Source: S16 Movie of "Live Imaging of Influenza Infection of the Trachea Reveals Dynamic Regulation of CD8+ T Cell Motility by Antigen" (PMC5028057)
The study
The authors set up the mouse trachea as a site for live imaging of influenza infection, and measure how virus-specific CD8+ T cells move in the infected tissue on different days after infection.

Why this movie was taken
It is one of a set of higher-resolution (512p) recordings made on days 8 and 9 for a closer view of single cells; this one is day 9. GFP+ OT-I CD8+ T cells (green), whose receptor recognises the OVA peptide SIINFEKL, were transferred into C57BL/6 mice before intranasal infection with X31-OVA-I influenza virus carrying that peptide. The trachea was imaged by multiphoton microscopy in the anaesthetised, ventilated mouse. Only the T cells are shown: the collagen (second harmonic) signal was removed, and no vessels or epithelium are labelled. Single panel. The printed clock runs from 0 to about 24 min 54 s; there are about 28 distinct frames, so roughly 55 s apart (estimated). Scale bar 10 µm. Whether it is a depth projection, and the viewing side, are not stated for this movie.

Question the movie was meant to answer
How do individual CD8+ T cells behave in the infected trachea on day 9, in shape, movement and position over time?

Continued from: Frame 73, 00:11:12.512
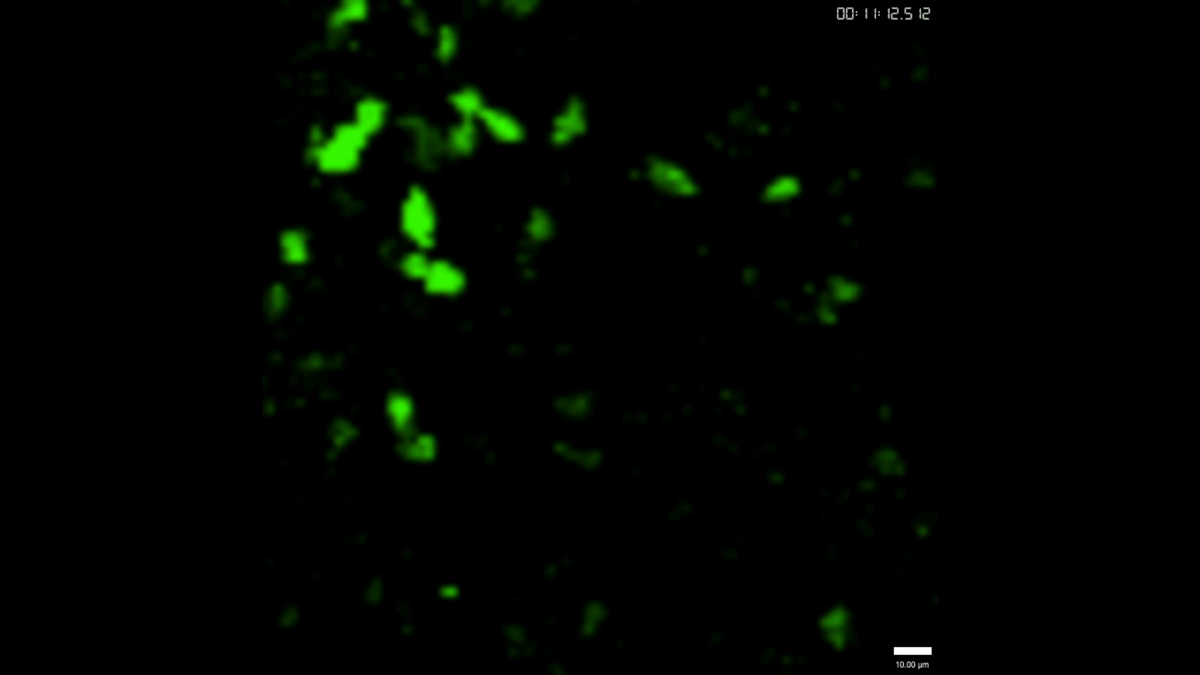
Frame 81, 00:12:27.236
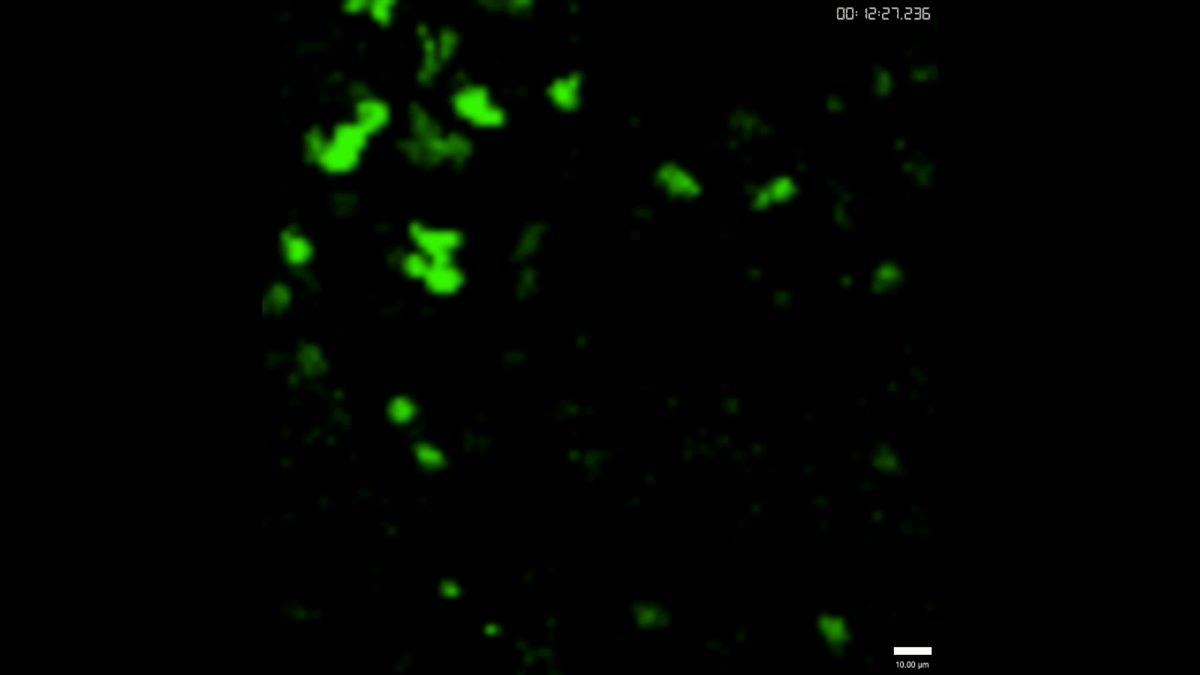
The bright OT-I cell reaches the stationary rounded pair and changes from crawling to spreading. Its body shifts about 8 µm (6–7 µm/min), then lies crosswise, about 14 µm wide, with a short stalk joining it to the larger partner. A crawler, perhaps this same cell, touched that partner at 02:29, so the spot is visited repeatedly. The single front has probably given way to broad adhesion, on the T cell or on an unlabelled antigen-bearing cell between them; being blocked by the pair would look similar. Neither partner yields.

The teardrop also draws back and broadens its contact with the stationary lobe. These returns modestly favour shared attraction, but contact still does not guarantee retention: lower down, two close cells separate as one rounds up in place and the other moves about 3 µm.

The branched outward cell compacts around one small process and advances about 8 µm, repeating its probe-then-advance cycle. On the sparse side, the departing cell and its partner now shift only about 2 µm each, so the earlier burst was short. The large waisted body remains anchored.

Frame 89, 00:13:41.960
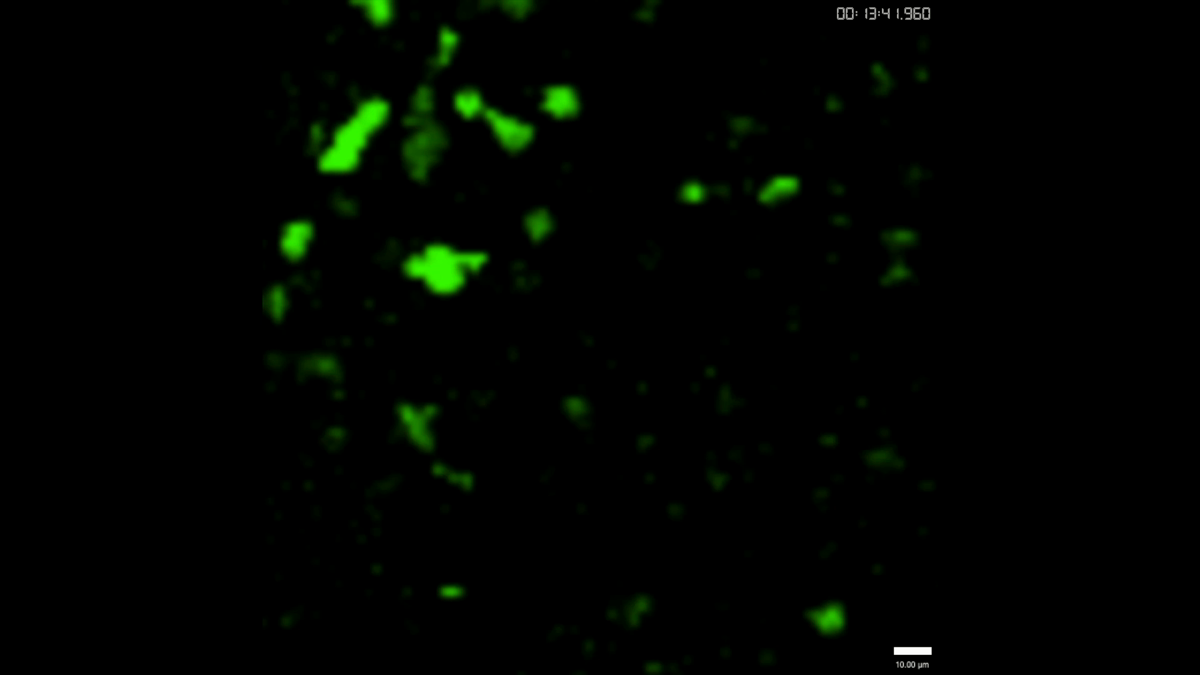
The visiting OT-I cell flattens onto the rounded pair and begins to reach past it: its crosswise body and stalk merge with the larger partner, and a process now projects about 7 µm beyond it. The visitor is probably crawling over this partner, with the process as a possible new front, or pressing against something beneath it, although overlap in depth would look the same. The pair itself still does not yield.

The teardrop leaves the stationary lobe by about 6–8 µm with its broad end ahead and a narrow end still touching. That polarity fits an actin-rich front dragging a uropod, and shows that its renewed contact was again brief.

Lower down, the rounded cell opens into a Y and shifts about 5 µm in the direction its former partner is leaving, while that partner thins and moves about 8–9 µm. It had kept its place since the start, so a long-held position can be given up. On the sparse side, the departing cell rounds up and turns back about 5 µm, so its direction is not sustained. The outward cell compacts and nearly pauses. The large body straightens its forked lobe but stays anchored.

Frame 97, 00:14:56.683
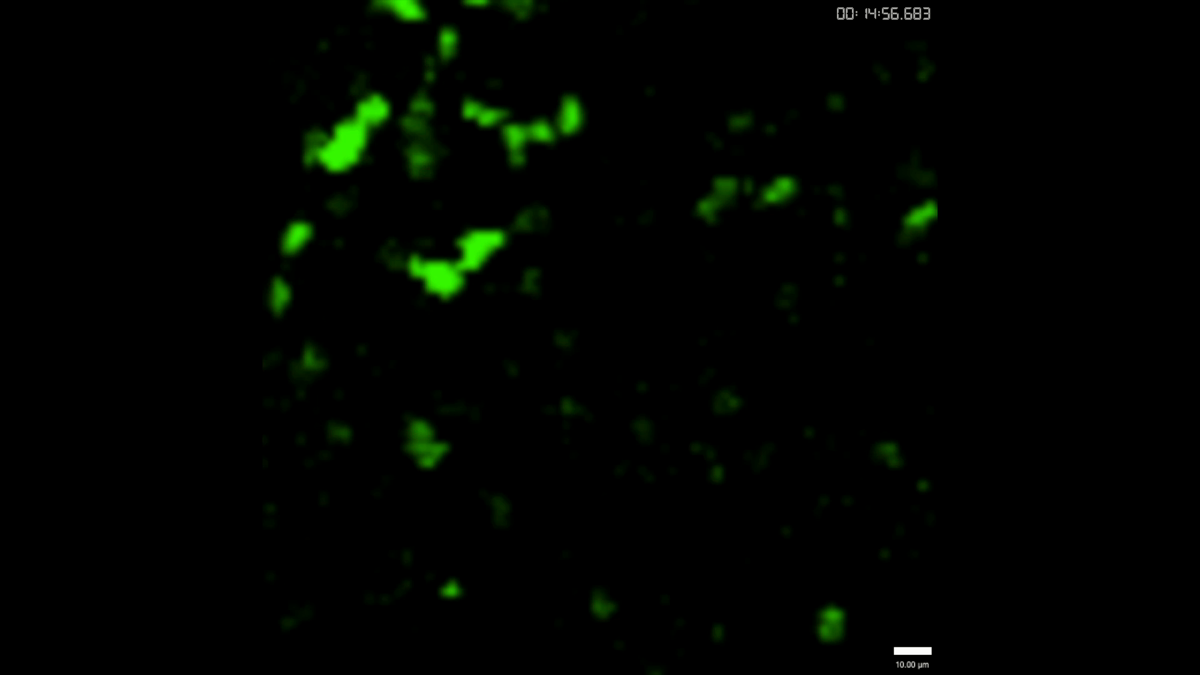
The OT-I cell visiting the rounded pair was passing by rather than settling. Its body now lies where its process projected, about 10 µm on (roughly 8 µm/min), leaving only a narrow link to the larger partner. The process was therefore probably its leading front, and the close overlap lasted only about two to three minutes. The pair again stays behind, so contact neither arrests the visitor nor mobilises its hosts.

The teardrop gives up its single axis, branching and extending an arm almost to the outward cell, which narrows and shifts about 5 µm. The formerly stationary lobe stretches to about 12 µm, perhaps beginning to crawl, though a tail left by the teardrop could contribute.

On the sparse side, the cell that turned back elongates and moves another 6–7 µm toward its unmoving partner, so such returns recur. The large body stays anchored, with a clearer neck that strengthens the two-cell reading.

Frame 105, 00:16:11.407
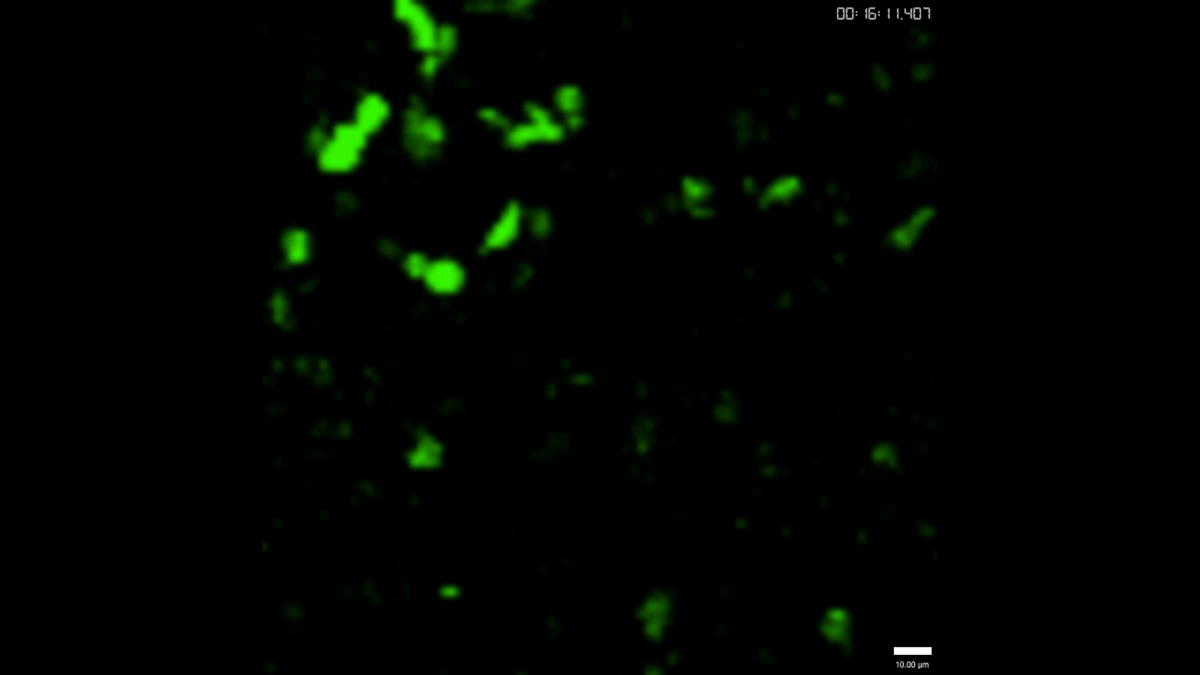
The visiting OT-I cell completes its escape, which supports the reading that it was passing the rounded pair. Its body moves another 8–9 µm (about 7 µm/min), and a narrow tail, probably a uropod, still points back across a clear gap. The larger partner smooths into a near-sphere in place, so the link has broken or been withdrawn without dragging it along.

At the upper edge, a bright cell stretches into the field and its narrow end now meets a compact cell, making a new contact. The former teardrop forks into a V but its centre shifts only about 4 µm, as if fronts compete. The adjacent lobe thins and dims, moving only about 3 µm, so its crawling remains unproven.

On the sparse side, the returning cell reverses again, retreating about 6 µm while its partner holds still; attraction to that partner therefore looks weak. In the lower tissue, a faint cell may have travelled about 14 µm, though a different cell rising into focus is possible. The large body stays anchored.

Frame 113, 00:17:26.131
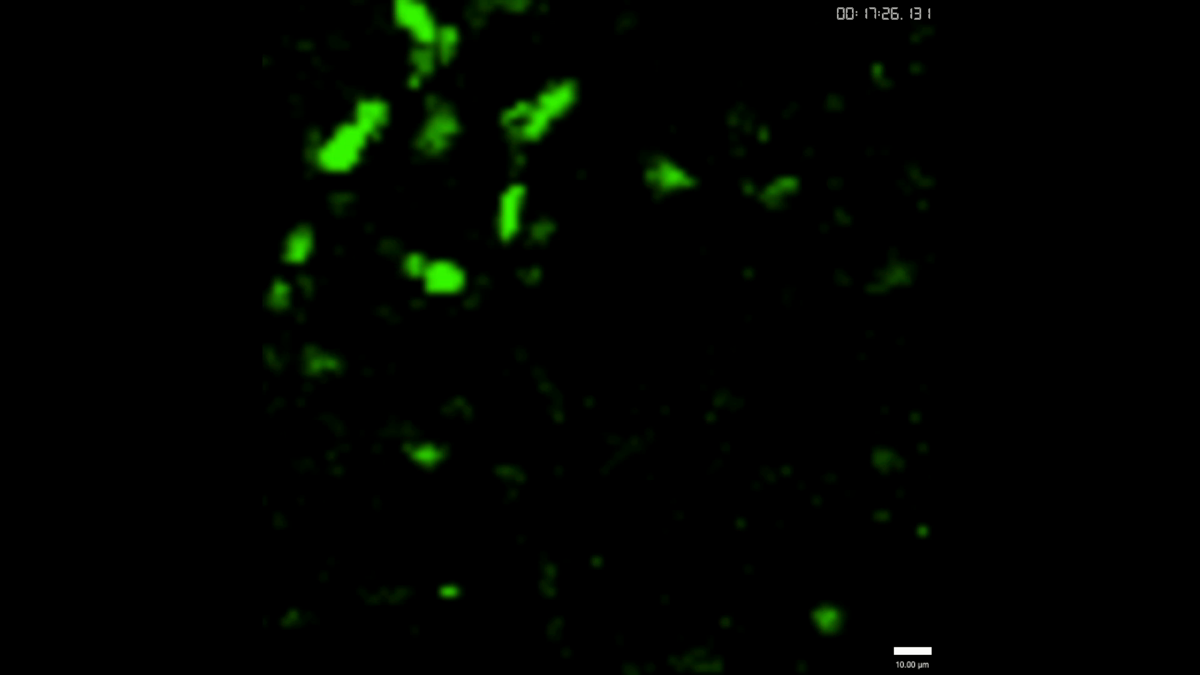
The OT-I cells in the main group crowd together again while the fast crawlers keep going. The V-shaped former teardrop and the outward cell now form one continuous body about 20 µm long, probably two cells pressed end to end, though overlap in depth could look the same. The thinned lobe is gone from its old place, and a looped strand about 7 µm away now joins this body. The lobe probably crawled in, which strengthens the case that it had begun to move, but it may instead have left focus.

The former visitor withdraws its tail from the rounded pair, straightens into a rod about 15 µm long and moves another 4–5 µm, still away from them. On the sparse side, the reversed cell retreats about 8–9 µm (7 µm/min), its point facing back like a uropod, further weakening attraction to its still partner.

Near the far edge, a cell fades while apparently shifting about 13 µm, and a lower cell disappears, both probably by moving in depth. The large body remains anchored.

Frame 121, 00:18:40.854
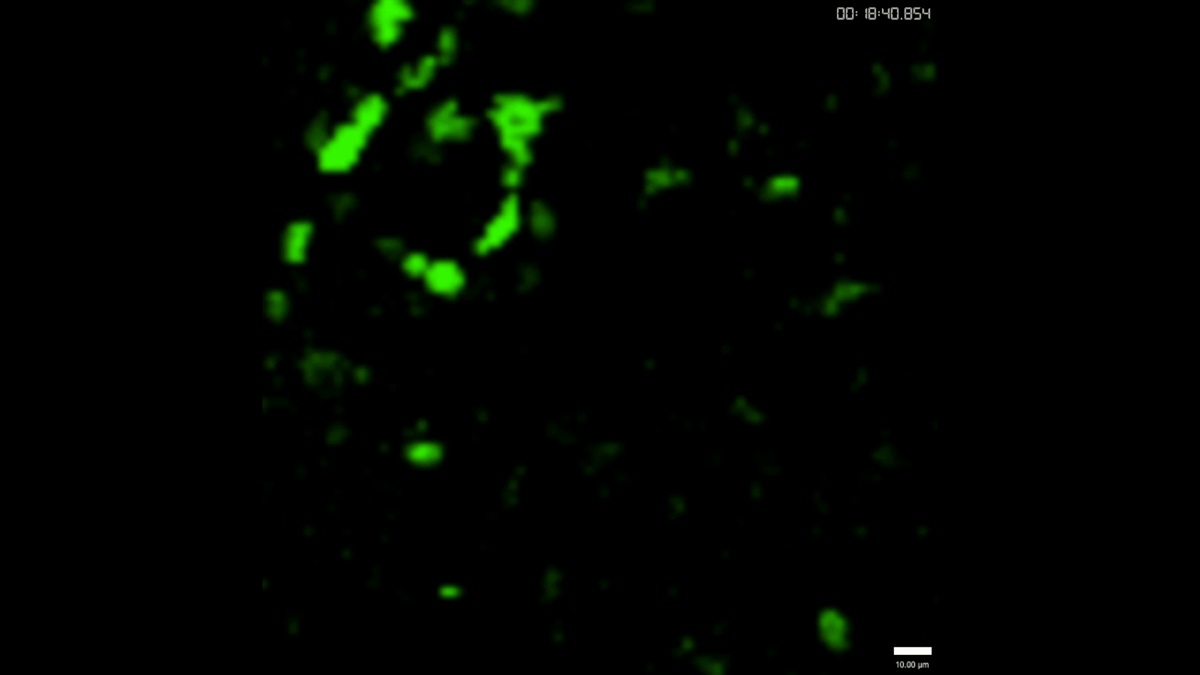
The OT-I cells in the main group gather around one spot instead of lying end to end. The 20 µm body draws back from its outer end, leaving one thin arm, and its mass shifts about 7 µm onto the former looped strand. A small dark gap persists there: the cells may be wrapping an unlabelled cell or fibre, although overlapping processes could leave the same hole. A new stalk and bead reach almost to the former visitor, probably a probing process or a dragged tail.

That visitor stops moving away. It tapers, and its centre shifts about 4 µm back toward the rounded pair, which holds still, so its escape was not sustained.

At the upper edge, the bright cell breaks its new contact and moves about 6 µm. On the sparse side, the reversed cell spreads in place, while the far-edge crawler brightens and probably covers about 14 µm (11 µm/min) along its earlier process, marking that as its front. The large body stays anchored.

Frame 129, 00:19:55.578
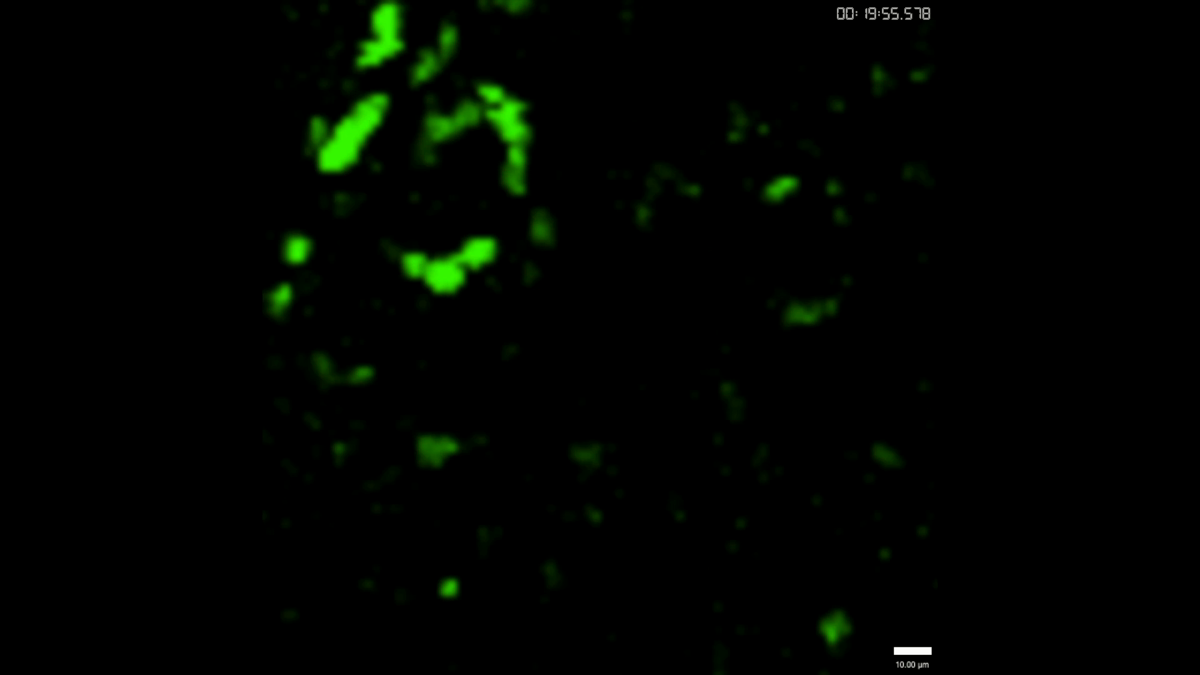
The crawling OT-I cell that left the rounded pair now returns to it, so it is revisiting rather than simply passing. Its centre moves about 9 µm (7–8 µm/min) as it rounds up, and a narrow bridge touches the larger partner; the pair again holds still. A repeat visit modestly favours local attraction or a confined path, but no target is labelled.

The gathered cells in the main group loosen into a curved chain. Their dark gap opens and the outer arm withdraws, so any wrapping was brief, and overlapping processes now seem likelier. The stalk and bead thicken into a dimmer body, suggesting a cell moving down it, while a neighbouring dim cell stretches toward the chain.

The large anchored body loses its neck and becomes a smooth rod, so that neck was weaker evidence for two cells than I suggested.

On the sparse side, the reversed cell breaks into faint patches, probably leaving focus. The far-edge crawler covers another 10–11 µm (8–9 µm/min), among the fastest here.

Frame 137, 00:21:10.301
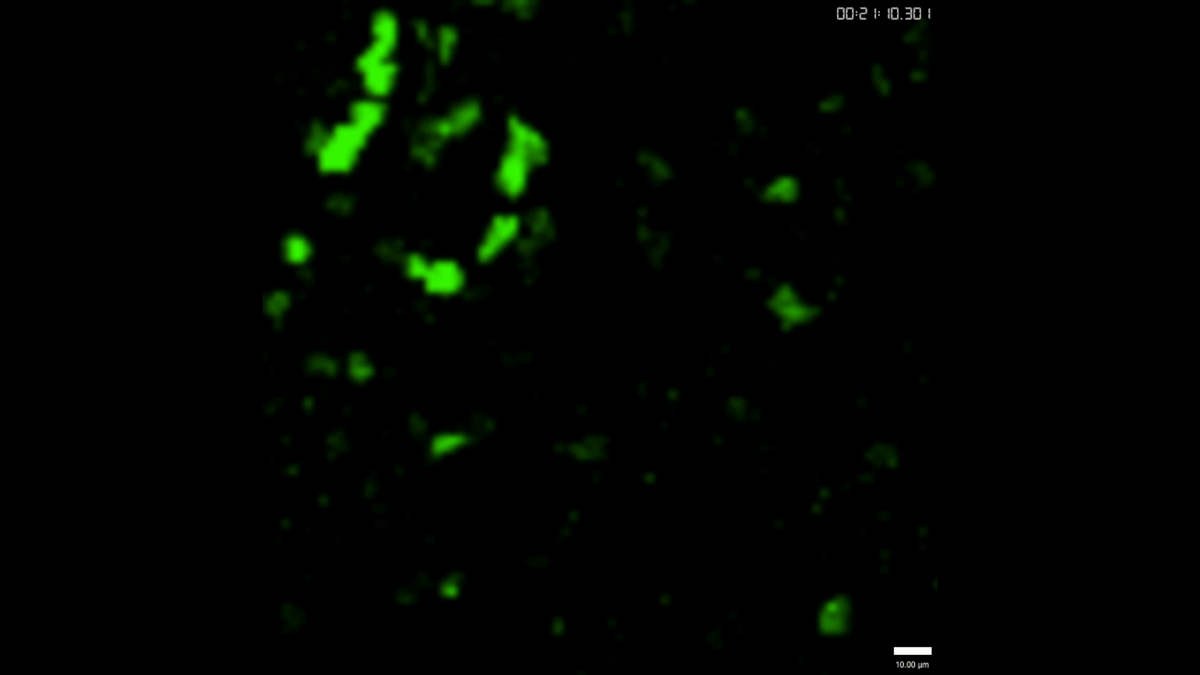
The OT-I cell revisiting the rounded pair leaves it again, so this second contact lasted under about 2.5 min. Its body shifts about 7 µm (5–6 µm/min) and stretches, with a narrow end facing the pair, probably a uropod being dragged away. The pair again stays put. Repeated short visits fit local back-and-forth search better than stable engagement, though brief antigen contacts cannot be excluded.

The curved chain contracts into a two-limbed wedge, loses contact with the dimmer cell, and shifts its mass about 8 µm toward the visitor, leaving roughly 5 µm between them. Its cells are probably pulling in their outer processes and advancing.

At the upper edge, the bright cell lengthens toward the large anchored body until they nearly touch. That body regains its waist without moving, so the neck comes and goes and cell number remains unresolved. On the sparse side, an elongated cell gathers into a branched shape, shifting about 5 µm, while the slender cell broadens in place.

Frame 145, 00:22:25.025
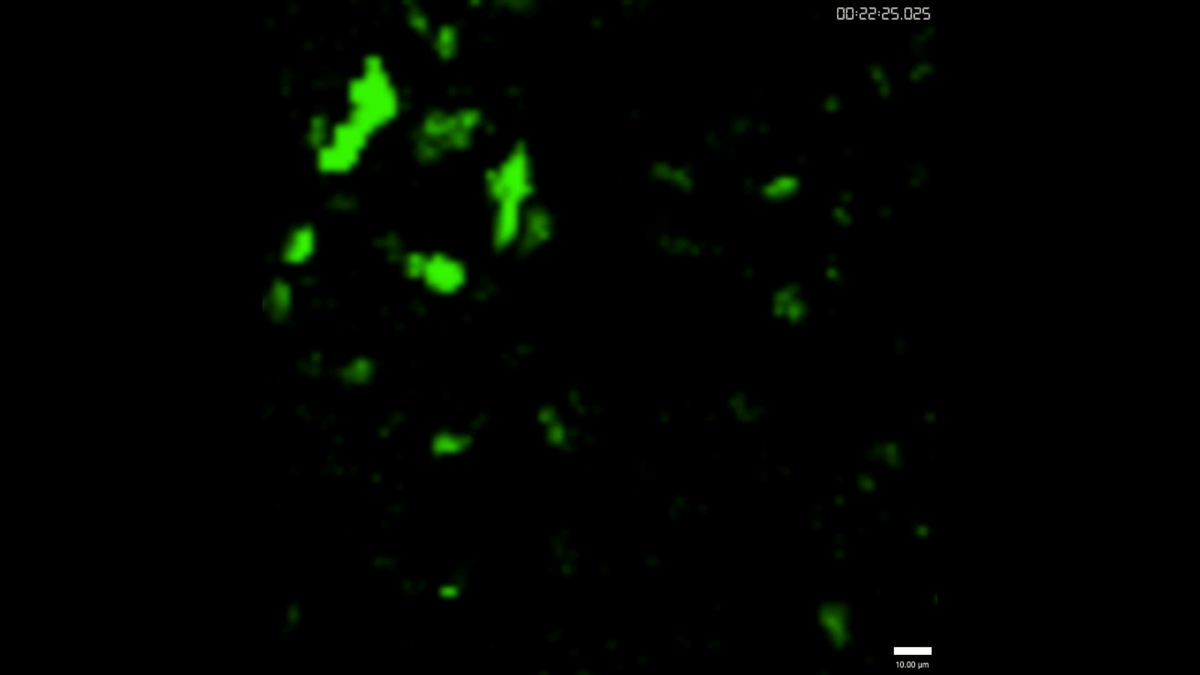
The OT-I cells in the main group close both remaining gaps, so separation again gives way to contact. The former visitor keeps moving away from the rounded pair, about 4–5 µm with its narrow end trailing, which supports that end as a uropod. The two-limbed wedge advances about 6 µm to meet it, and together they form a continuous body about 30 µm long. Approach from both sides fits mutual attraction or a shared narrow path; contact and overlap in depth cannot be separated here.

At the upper edge, the bright cell withdraws its rear by about 12 µm and packs its mass against the large anchored body, its centre shifting about 10 µm (8 µm/min). The anchored body's far end does not move, so this arrival does not dislodge it.

In the lower tissue, a faint cell probably crawls about 11 µm while brightening, perhaps also changing depth. On the sparse side, the branched cell rounds up and the slender cell narrows again, both almost in place. The rounded pair still holds.

